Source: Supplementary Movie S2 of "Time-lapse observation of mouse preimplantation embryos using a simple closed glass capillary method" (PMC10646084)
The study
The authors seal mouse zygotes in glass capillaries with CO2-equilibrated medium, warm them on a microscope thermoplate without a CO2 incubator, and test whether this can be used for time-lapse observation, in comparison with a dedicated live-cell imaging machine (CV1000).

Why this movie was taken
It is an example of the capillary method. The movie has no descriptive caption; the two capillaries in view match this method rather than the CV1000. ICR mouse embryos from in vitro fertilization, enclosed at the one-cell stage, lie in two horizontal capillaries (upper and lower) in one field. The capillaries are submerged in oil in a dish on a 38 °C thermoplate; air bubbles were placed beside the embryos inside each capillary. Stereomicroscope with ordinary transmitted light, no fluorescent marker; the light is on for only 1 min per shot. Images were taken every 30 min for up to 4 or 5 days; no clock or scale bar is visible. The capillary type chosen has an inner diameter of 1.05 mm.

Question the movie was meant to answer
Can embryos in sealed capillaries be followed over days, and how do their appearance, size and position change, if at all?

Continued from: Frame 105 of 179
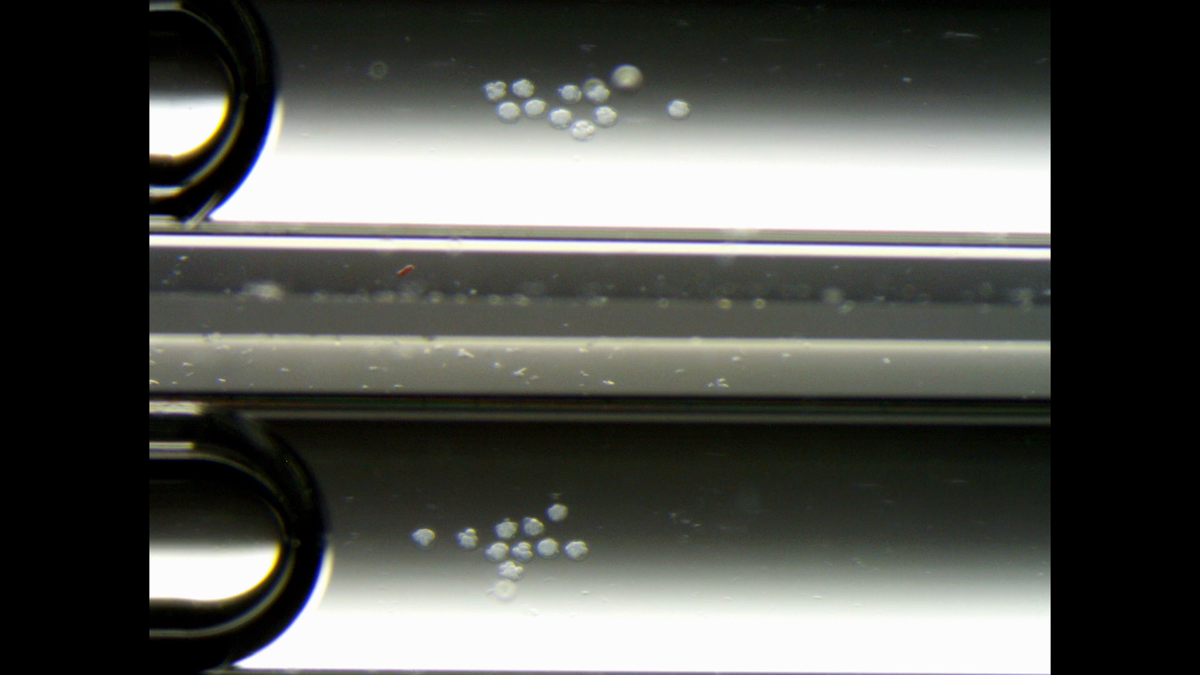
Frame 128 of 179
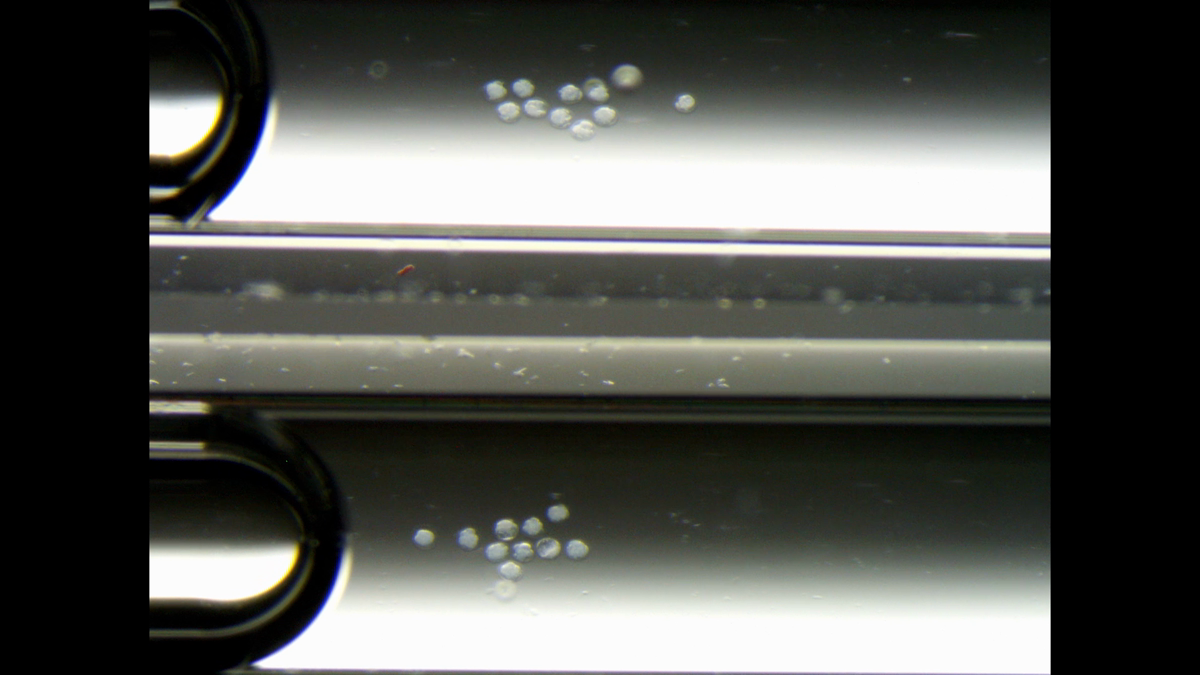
Leading embryos are starting to cavitate from about 61.5 hours, while later ones finish compacting. Two in the lower group, one in its upper middle and the early compactor on its right, show a clearer interior within a rim and by 63.5 hours look slightly larger; both changes fall in the last couple of hours. In the upper group, an embryo near the middle shows a clear pocket at about 61.5 to 62.5 hours, is dense again at 63 and clear on one side at 63.5, as if its first cavity leaked and began again, though a roll could contribute.

In other mouse embryos, outer trophectoderm cells seal with tight junctions and Na⁺/K⁺-ATPase drives ions inward, so water follows and collects as a blastocoel [PMC3162003]. That would explain clearing and enlargement without cytoplasmic growth.

The compacted embryo nearest the lower bubble becomes irregular and knobbly at about 51.5 to 54 hours, then smooth again by 55. In other embryos, dividing blastomeres round up and bulge out of the compacted eight-cell embryo [PMC2781390], so this is probably the next cleavage rather than failed compaction. Its neighbour looks round only briefly, near 60.5 hours, and is lobed again by 62.5. The pale body remains unchanged.

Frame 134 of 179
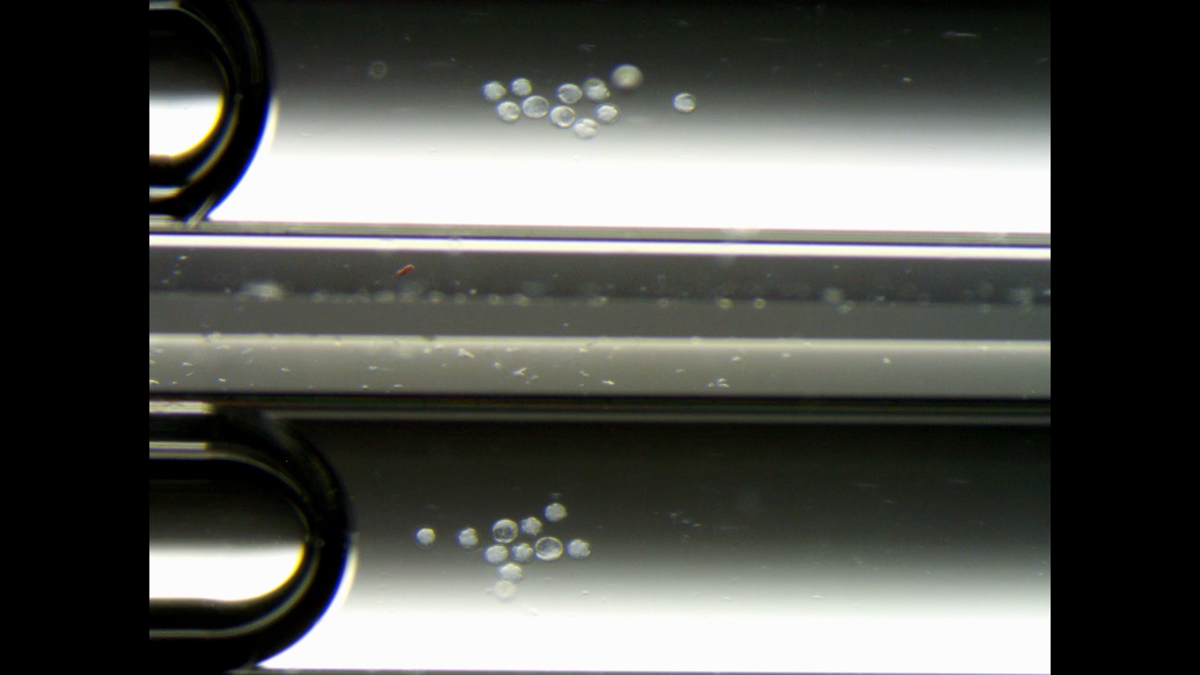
The leading embryos are now blastocysts: by about 66.5 hours, the two lower leaders have enlarged to roughly 1.4 times their earlier diameter, and each has a clear interior within a thin, bright rim. Together, clearing and enlargement confirm the cavitation of three hours ago. Fluid is accumulating faster than it leaks out, so the trophectoderm is probably well sealed and pumping ions. Cavity pressure would stretch this outer epithelium and begin to thin the zona. A thicker bright zone on one side of each could be the inner cell mass, but cells cannot be resolved.

The upper group is now following. Two embryos near its middle become rounder, larger and clear-centred, and a third just above them shows a partly clear interior. The lone upper embryo also swells, with a clear pocket that appears from about 64.5 hours, so it too has probably begun a cavity.

Most other lower embryos remain small and dense, several of them knobbly, including the neighbour of the one nearest the bubble. Cavity formation therefore varies widely even within one capillary, favouring embryo-to-embryo differences in timing or competence over a shared medium effect. The pale body remains unchanged.

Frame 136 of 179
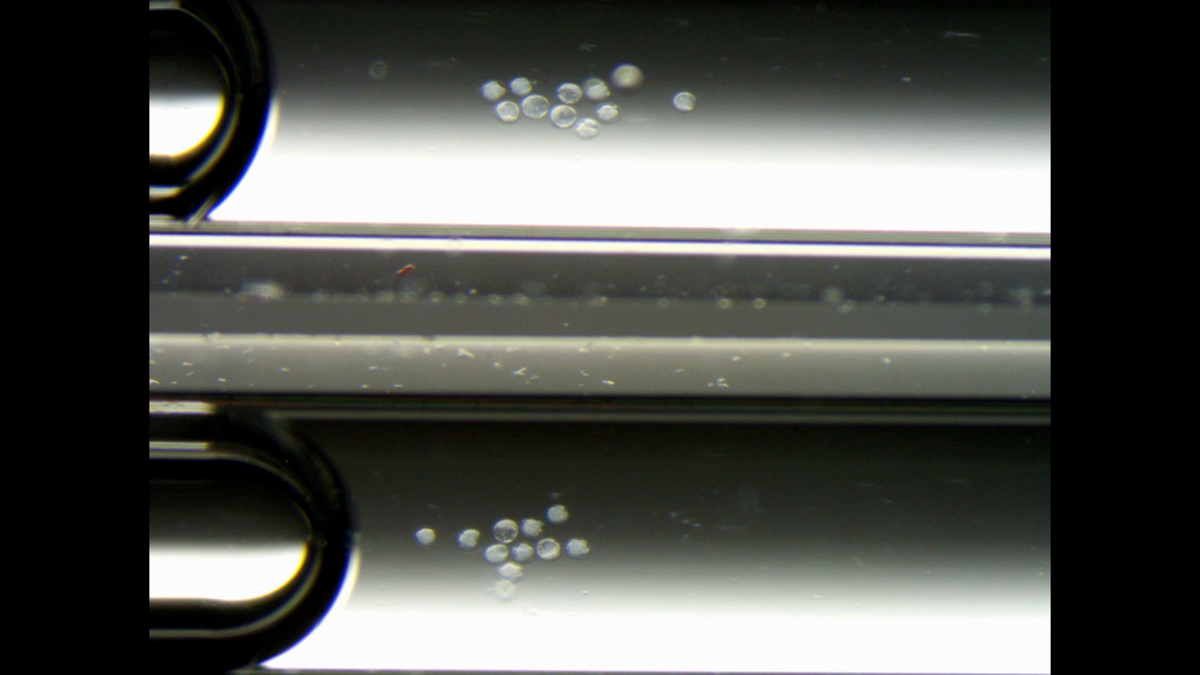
One of the lower blastocysts, the early compactor on the group's right, has partly collapsed. Between about 66.5 and 67 hours it goes from a large, slightly oval, clear body to a smaller, rounder one with a greyer interior, and it stays small at 67.5 hours. Loss within a single 30-minute interval fits fluid escaping from the blastocoel, much faster than the preceding hours of filling. In other mouse blastocysts, cavity pressure can briefly open trophectoderm junctions, often near a dividing cell, and the stretched epithelium then recoils. That is probably what happened here, although a roll of an oval embryo could account for part of the change.

The other lower leader stays expanded beside it, so a sudden change in the shared medium is unlikely. The two clear upper blastocysts also hold their size, one perhaps still filling. Only re-expansion would show that the collapsed embryo's epithelium has resealed and kept pumping.

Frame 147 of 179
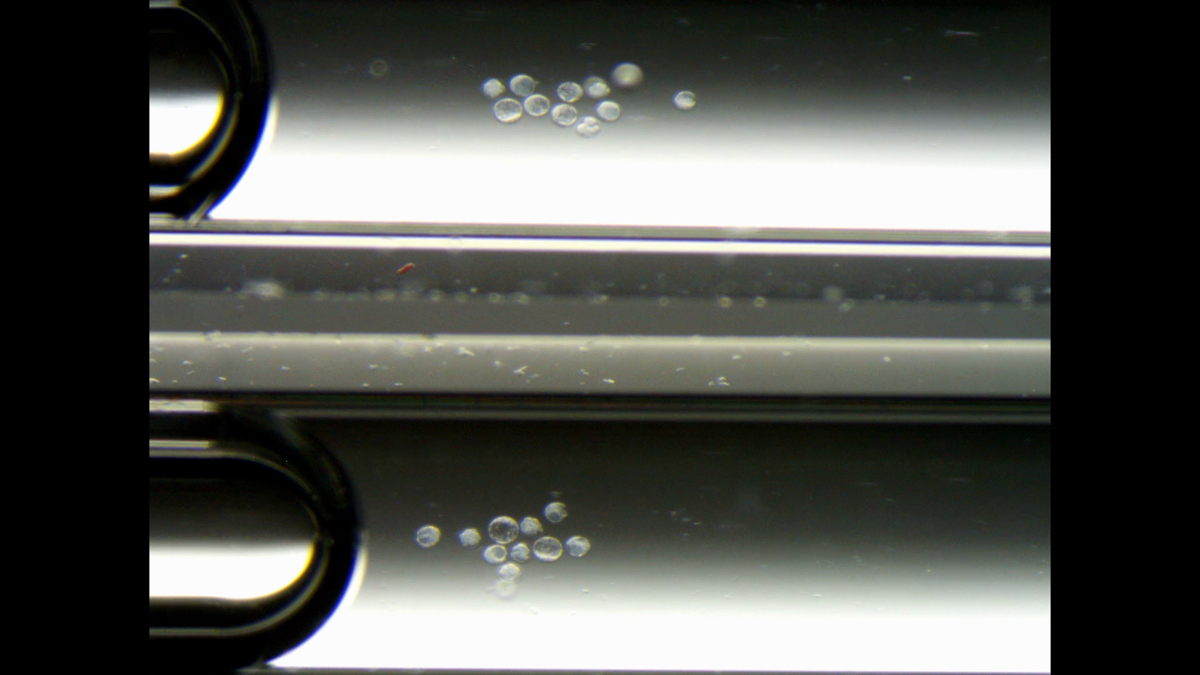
The collapsed lower blastocyst has resealed and refilled. It is oval and enlarging by about 68 to 70 hours, and by 73 hours it is slightly larger than before the collapse. Recovery over some six hours after loss within one interval supports fluid escape through a brief trophectoderm leak, with ion-driven water entry continuing afterwards, rather than a roll.

Similar losses occur elsewhere at other times. The lone upper embryo shrinks at about 68 hours and keeps a small clear pocket, swelling again from about 71.5. A clear upper blastocyst near the group's middle shrinks by about a quarter in diameter between 68.5 and 69.5 hours and has largely regained size, and the one just below it loses fluid from 71.5. Such separately timed collapses point to events within individual epithelia, not a shared disturbance of the medium.

More embryos are cavitating. Two on the left side of the upper group become larger and clear. In the lower group, the embryo below the left-hand leader opens a rounded cavity in a thick wall from about 68 hours, two at the right edge clear from about 71, and the embryo nearest the bubble, dense until about 69.5, swells and shows a curved boundary inside. Its neighbour stays small and knobbly. No embryo has visibly hatched.

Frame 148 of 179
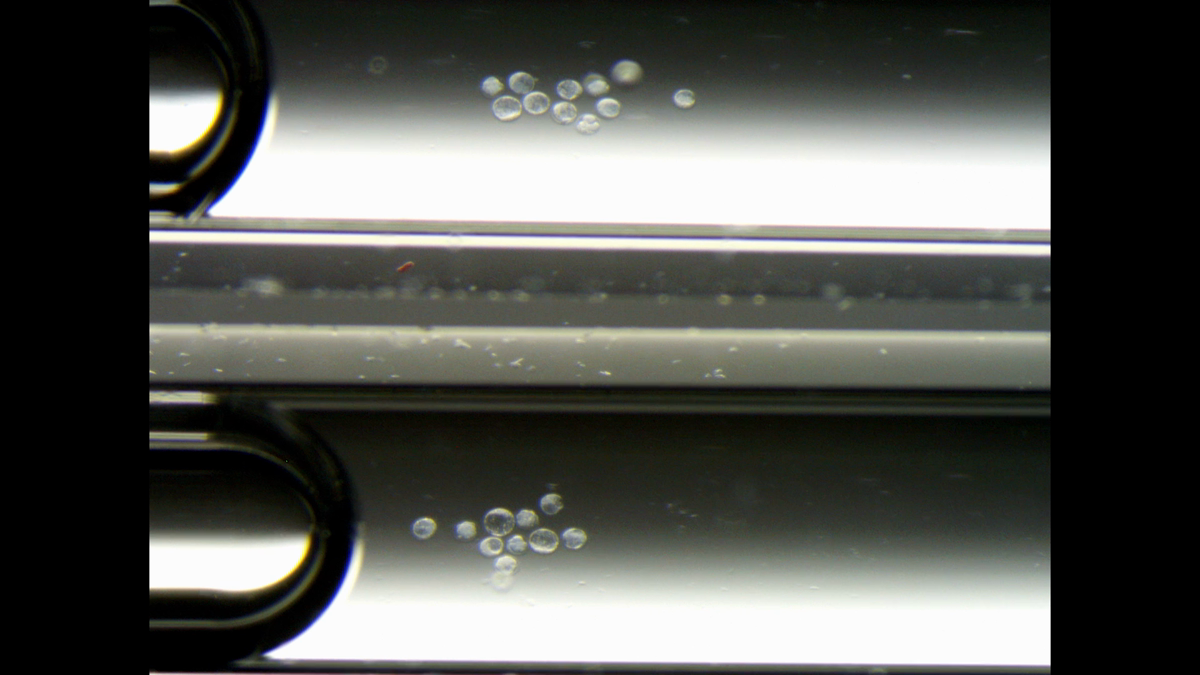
Most blastocysts hold their volume over this half hour, to about 73.5 hours, so ion-driven water entry and leakage are probably near balance, or net filling is too slow to show in one interval. The two lower leaders stay expanded and clear, including the one that refilled after collapse, which suggests that its trophectoderm seal is holding. The embryo nearest the lower bubble keeps its size and clear interior, supporting a persisting cavity, while its small, knobbly neighbour still shows none. An exception is the lower of the two clear blastocysts in the middle of the upper group, which shrinks slightly further within its zona, so it is probably still losing fluid.

Just below the left-hand lower leader, another embryo keeps its rounded clearing within a thick bright wall, an early blastocoel not yet large enough to stretch the outer cells thin.

The lower embryos shift together with their bubble and the capillary wall, more than the upper set does. The lower capillary itself has therefore been displaced slightly; the embryos have not migrated, and none visibly hatches.

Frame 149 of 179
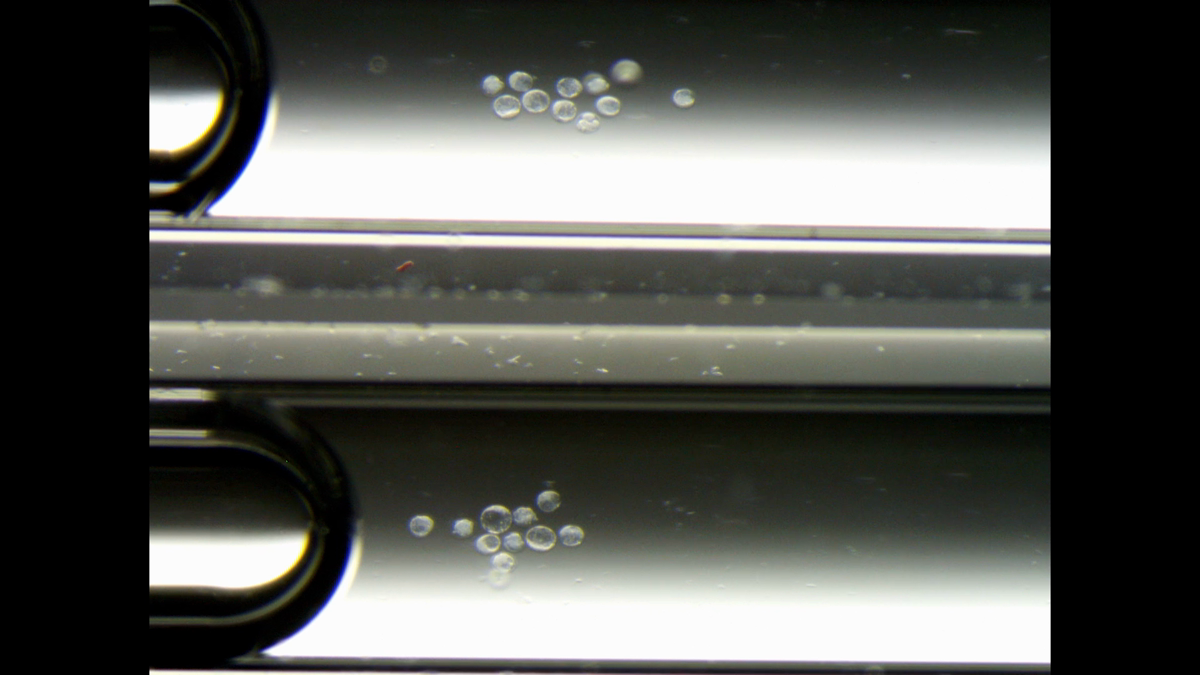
The embryos show no clear developmental step over this half hour, to about 74 hours, so the expanded blastocysts are probably still balancing fluid pumping against leakage. The two lower leaders stay large and thin-rimmed, with no collapse, and the clear upper blastocysts also hold their size.

The embryo nearest the lower bubble keeps its diameter, but its grey interior now looks more unevenly divided from the bright rim. That fits a young blastocoel beside a cell mass, although a slight roll could produce the same view. The embryo below the left-hand lower leader still has its rounded clearing within a thick wall, which supports a real early cavity; any widening is too small to call. The knobbly neighbour remains small and dense, so it is still lagging or has stalled.

The lower embryos move again with marks on their capillary wall, supporting slight displacement of the capillary rather than embryo movement. None visibly hatches.

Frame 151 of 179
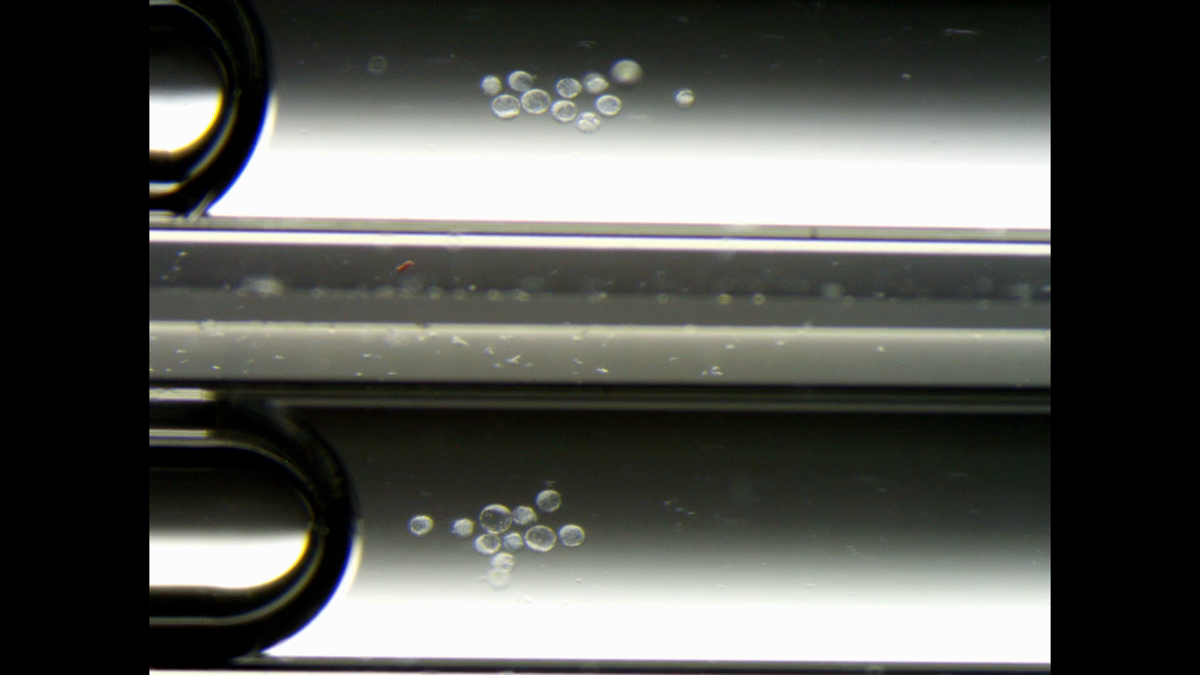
The lone embryo in the upper capillary has again lost blastocoel fluid. At about 74 hours it fills its zona as an oval with a partly clear interior. By 74.5 hours it is smaller, with a bright mass inside and a gap beneath the zona, and at 75 hours it remains small with only a narrow clear pocket left. Shrinkage within one interval fits a brief trophectoderm leak and recoil, like the collapse from which it had refilled a few hours before; only refilling would show that it has resealed this time.

The embryo nearest the lower bubble also becomes slightly smaller and flatter in the last half hour, with a clearer spot inside a brighter rim. This could be a small fluid loss or a turn that presents its cavity differently, so collapse is less certain here.

The two lower leaders and the clear upper blastocysts hold their size, again pointing to events in individual epithelia rather than a change in the shared medium. The knobbly lower neighbour still shows no cavity, and no embryo visibly hatches.

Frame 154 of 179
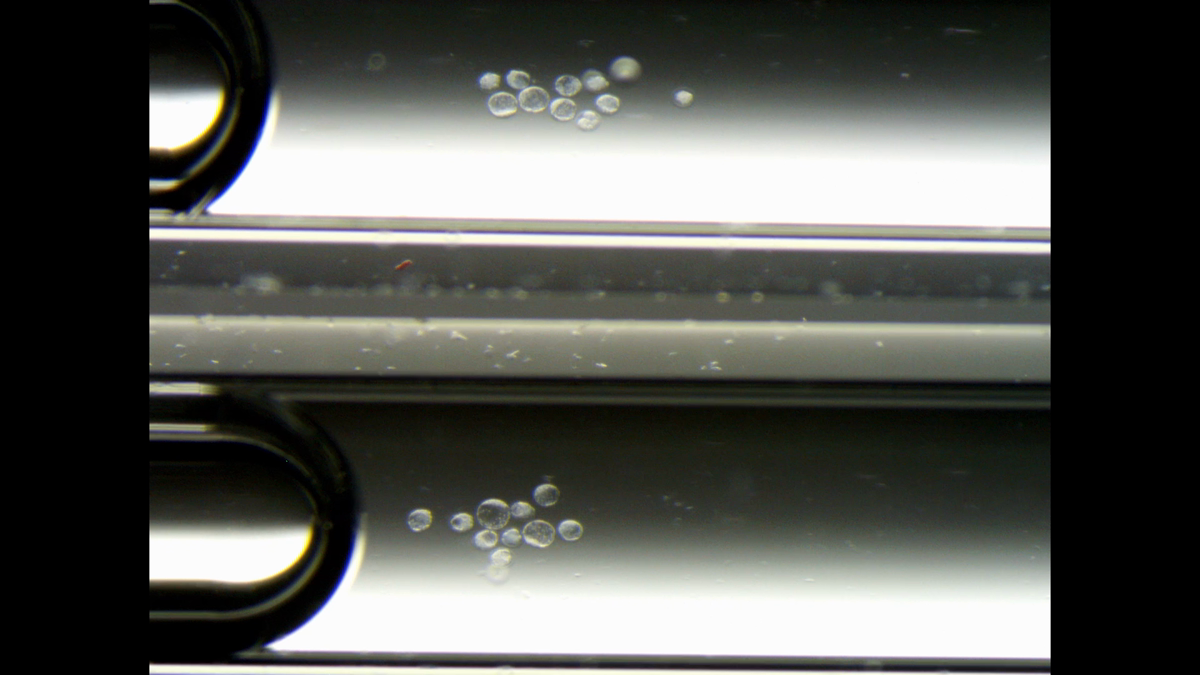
A late embryo is starting its blastocoel: the small, knobbly neighbour of the embryo nearest the lower bubble becomes smoother, slightly larger and oval by about 76 hours, with a small clearer area inside that persists at 76.5 hours. This weakens the earlier suggestion that it had stalled. Its outer cells are probably now sealed well enough to trap pumped fluid, some 14 hours after the leaders began to clear, although a roll could contribute.

Other embryos lose fluid. The one below the left-hand lower leader shrinks at about 75.5 hours, as does a clear one on the right of the upper group, and the second from the left in the upper row begins to shrink at 76.5. The lone upper embryo, instead of refilling, loses its last clear pocket at about 76 hours and becomes a small, bright, compact body, so its trophectoderm is probably still leaking or pumping too slowly. The embryo nearest the lower bubble regains a rounder, larger outline step by step, which fits a small leak being refilled.

The two lower leaders remain expanded and thin-walled, so their seals are holding, and none visibly hatches. In the last half hour the lower embryos shift with their capillary wall once more.

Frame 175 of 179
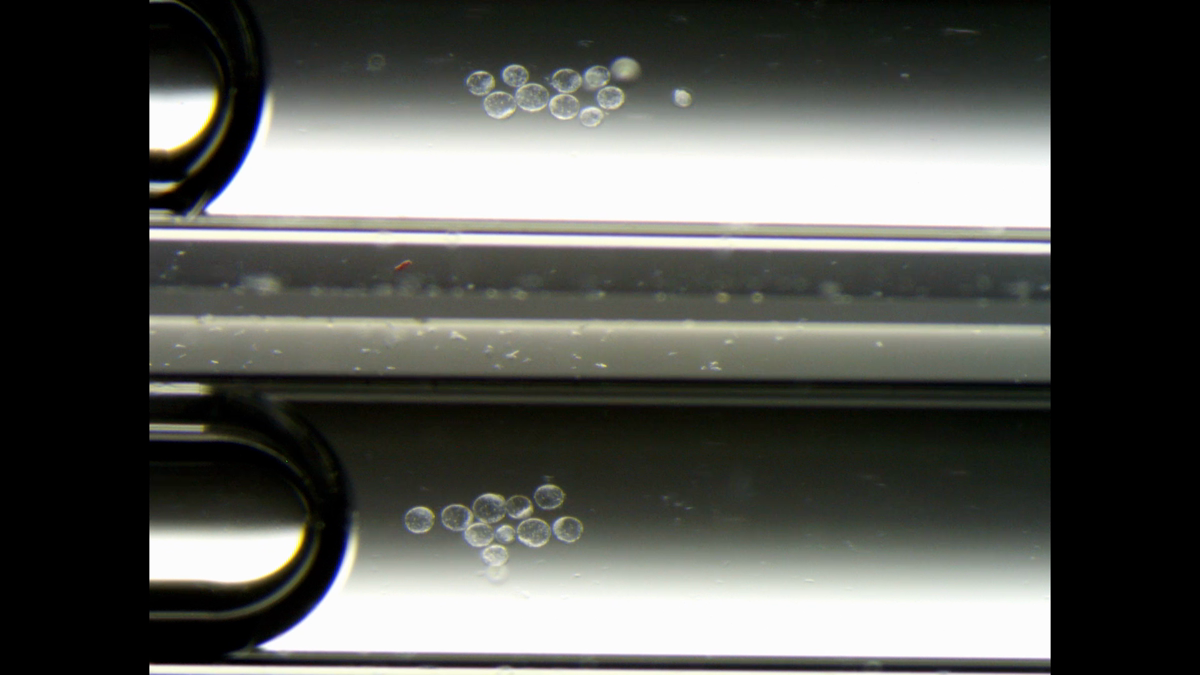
Late embryos are now catching up, and most of the group has become expanded blastocysts by about 87 hours. The once-knobbly neighbour of the embryo nearest the lower bubble swells steadily into a large, clear sphere, confirming its blastocoel. Its bright crescent on one side is probably the inner cell mass pressed against the trophectoderm. The embryo below the left-hand lower leader widens and its thick wall thins, the dense one to that leader's right clears from about 79 hours, and the leftmost upper embryo enlarges after about 80. Lasting differences in start time fit embryo-intrinsic timing.

Filling is repeatedly interrupted. The right-hand lower leader shrinks at about 78 hours, regains its size by 81 and shrinks again at 84.5; the second upper embryo from the left falls back to a small, dense body by 79.5 before refilling; and at least four others drop within one or two intervals between 80 and 85.5 hours and most swell again. Loss in minutes to an hour and recovery over hours fit brief leaks in a pumping epithelium, each embryo on its own schedule.

One small, dense embryo in the middle of the lower group, among the last through the second cleavage, still shows no expanded cavity. The lone upper embryo stays small, bright and irregular some 12 hours after shrinking, and is probably failing. No embryo has clearly hatched.

